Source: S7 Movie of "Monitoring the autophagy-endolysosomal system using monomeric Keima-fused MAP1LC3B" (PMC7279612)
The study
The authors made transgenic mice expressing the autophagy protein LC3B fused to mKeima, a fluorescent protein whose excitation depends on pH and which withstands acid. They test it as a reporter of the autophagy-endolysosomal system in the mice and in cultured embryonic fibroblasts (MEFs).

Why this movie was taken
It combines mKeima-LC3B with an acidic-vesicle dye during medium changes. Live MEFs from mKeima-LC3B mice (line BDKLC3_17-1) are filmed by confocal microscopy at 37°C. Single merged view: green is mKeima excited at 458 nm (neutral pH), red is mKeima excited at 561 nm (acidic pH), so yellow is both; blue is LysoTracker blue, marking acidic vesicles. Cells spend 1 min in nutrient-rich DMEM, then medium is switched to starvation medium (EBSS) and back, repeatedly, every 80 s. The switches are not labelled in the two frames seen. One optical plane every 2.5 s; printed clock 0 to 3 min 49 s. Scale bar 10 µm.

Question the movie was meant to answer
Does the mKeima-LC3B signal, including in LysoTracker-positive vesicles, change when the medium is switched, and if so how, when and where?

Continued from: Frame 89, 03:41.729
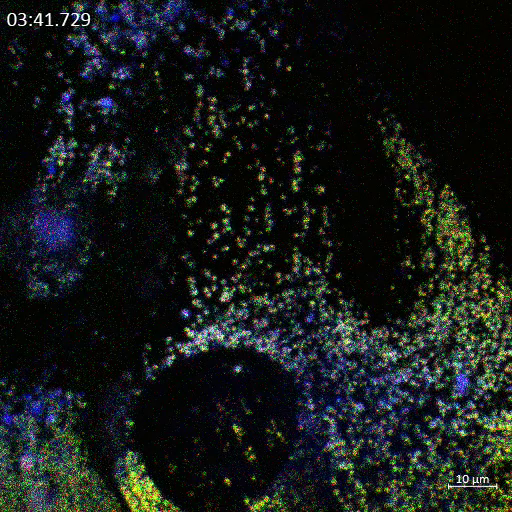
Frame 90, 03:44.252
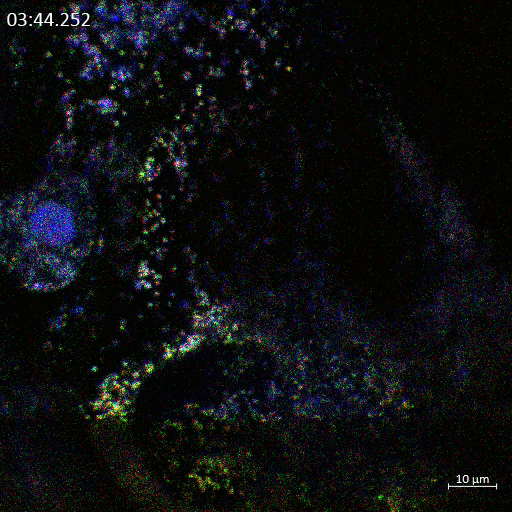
The fibroblasts have been displaced from the optical plane again, most likely by the start of the next medium exchange, rather than having lost their LC3B vesicles. Within 2.5 s the outer edge and much of the perinuclear cytoplasm lose sharp puncta at both mKeima excitations, leaving faint LysoTracker-leaning haze, while the rounded neighbour and the vesicle column beside it sharpen. This comes about 81 s after the 02:23 jolt, which itself followed the 01:05 one by 78 s, so it is probably the second switch toward EBSS.

The nuclear profile shrinks and puncta resolve across its lower part, as expected nearer the nucleus's top; vesicles therefore probably lie above it as well as beneath. Puncta beside the nucleus end along an abrupt straight line, suggesting further movement during the scan.

Vesicles in the upper cytoplasm keep their layout, mKeima mix and LysoTracker, so proton gradients have not broadly collapsed. No starvation response can be read yet.

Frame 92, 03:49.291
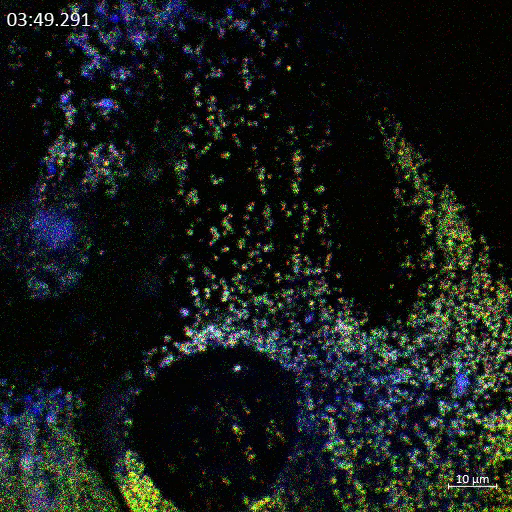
The fibroblasts kept their LC3B vesicles and acidic compartments through the start of the third exchange. At 03:46 the flat cell is sharp only below a straight line level with the top of its nucleus, and by 03:49 its upper cytoplasm and outer edge are back too. A return to the optical plane partway through a scan explains this; making autophagosomes could not. The rounded neighbour blurs in step, and the LysoTracker-rich body among the puncta beyond the nucleus reappears in place with its dye.

The neutral-leaning mKeima balance of the refed period survives the jolt unchanged in edge, perinuclear and neighbouring-cell vesicles, and LysoTracker is at its earlier level. Mechanical displacement alone therefore does not acidify these compartments. If each exchange removes medium and adds the new one about 10 s later, EBSS has not yet arrived, so the movie ends without testing a second starvation response. The first acidification and its reversal were large, field-wide and sustained, so a real response to the medium is the best reading, though one cycle in one field cannot name its cause.

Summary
These fibroblasts hold a large standing pool of LC3B vesicles, and mKeima's 561/458 ratio tracks the pH around it. From 0 to 01:00, in nutrient-rich medium, puncta jostle in place, the ratio is flat (about 1.1–1.25 on the display scale), and LysoTracker creeps up slightly. A jolt at 01:05, probably medium removal, moves the cells out of focus but leaves the ratio unchanged. With the second jolt at 01:15, probably EBSS addition, the ratio begins to climb; by about 01:30 it has nearly doubled and it holds through 02:18, while LysoTracker peaks about 25–50% higher. The 02:23 jolt again changes only focus. After the 02:33 jolt, probably DMEM addition, the ratio falls within one frame to about 0.85, and LysoTracker later returns to about its starting level. The neutral-leaning state lasts to 03:49. No wave of new autophagosomes appears, so existing compartments probably acidify in EBSS and recover on refeeding. A third exchange begins near 03:44, but the movie ends before a response.

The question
Yes: mKeima-LC3B changes with the medium, quickly, reversibly and almost everywhere. Puncta rich and poor in LysoTracker shift alike (1.15 to 2.14 and 1.20 to 2.40), as do outer-edge vesicles, the mKeima-rich band and neighbouring cells. Frames 01:13, 01:30, 02:31, 02:38 and 03:36 show this best. The shift starts at about 01:15–01:18, is complete within 10–15 s, and reverses within about 3 s in the large cell. Focus cannot explain it: 458-nm signal falls while 561-nm signal holds or rises, and jolts without a new medium leave the ratio alone. The authors' other films agree: alternating media shift the ratio both ways, DMEM-to-DMEM exchange gives no comparable swing, and LysoTracker in another field rises in EBSS and falls in DMEM. The end ratio below the start is partly drift, since steady medium also lowers it by about 12% in a similar time, probably through bleaching. Unlabelled switches, display-scaled merged channels and one cycle prevent measuring absolute pH or autophagic flux.

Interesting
1. LC3B puncta, a dense mKeima band and hazy cytoplasm shift together, so cytosolic as well as luminal pH may follow the medium. mKeima's pKa is about 6.5 (PMC6936337), so it could report both. mTORC1 control of V-ATPase works over tens of minutes (PMC9385660); glutamine-derived ammonium moves lysosomal pH within about 90 s (PMC9819001) and is a faster candidate, as is a medium pH difference. In the authors' EBSS-plus-chloroquine film the 561-nm rise still comes first and then reverses over minutes. Sure of the shift, unsure of the cause. Test: pH-matched media, glutamine or ammonium added back, bafilomycin, and a cytosolic pH sensor.

2. LC3B vesicles above the rounded neighbour lag the large cell by a few seconds in both directions: less shifted at 01:23, and still 561-leaning at 02:36 but switched by 02:38. Slower local medium exchange or cell-specific buffering could explain it. Moderate confidence in the lag. Test: tracer dye in the medium with fast ratiometric z-stacks.

3. LC3B forms rings about 3–4 µm wide, seen at 02:18 and 02:31. They could be LC3 conjugated to single-membrane swollen endolysosomes, or puncta around vacuoles. Low confidence. Test: LAMP1 labelling and electron microscopy, with cells lacking FIP200 or the ATG16L1 WD40 domain.

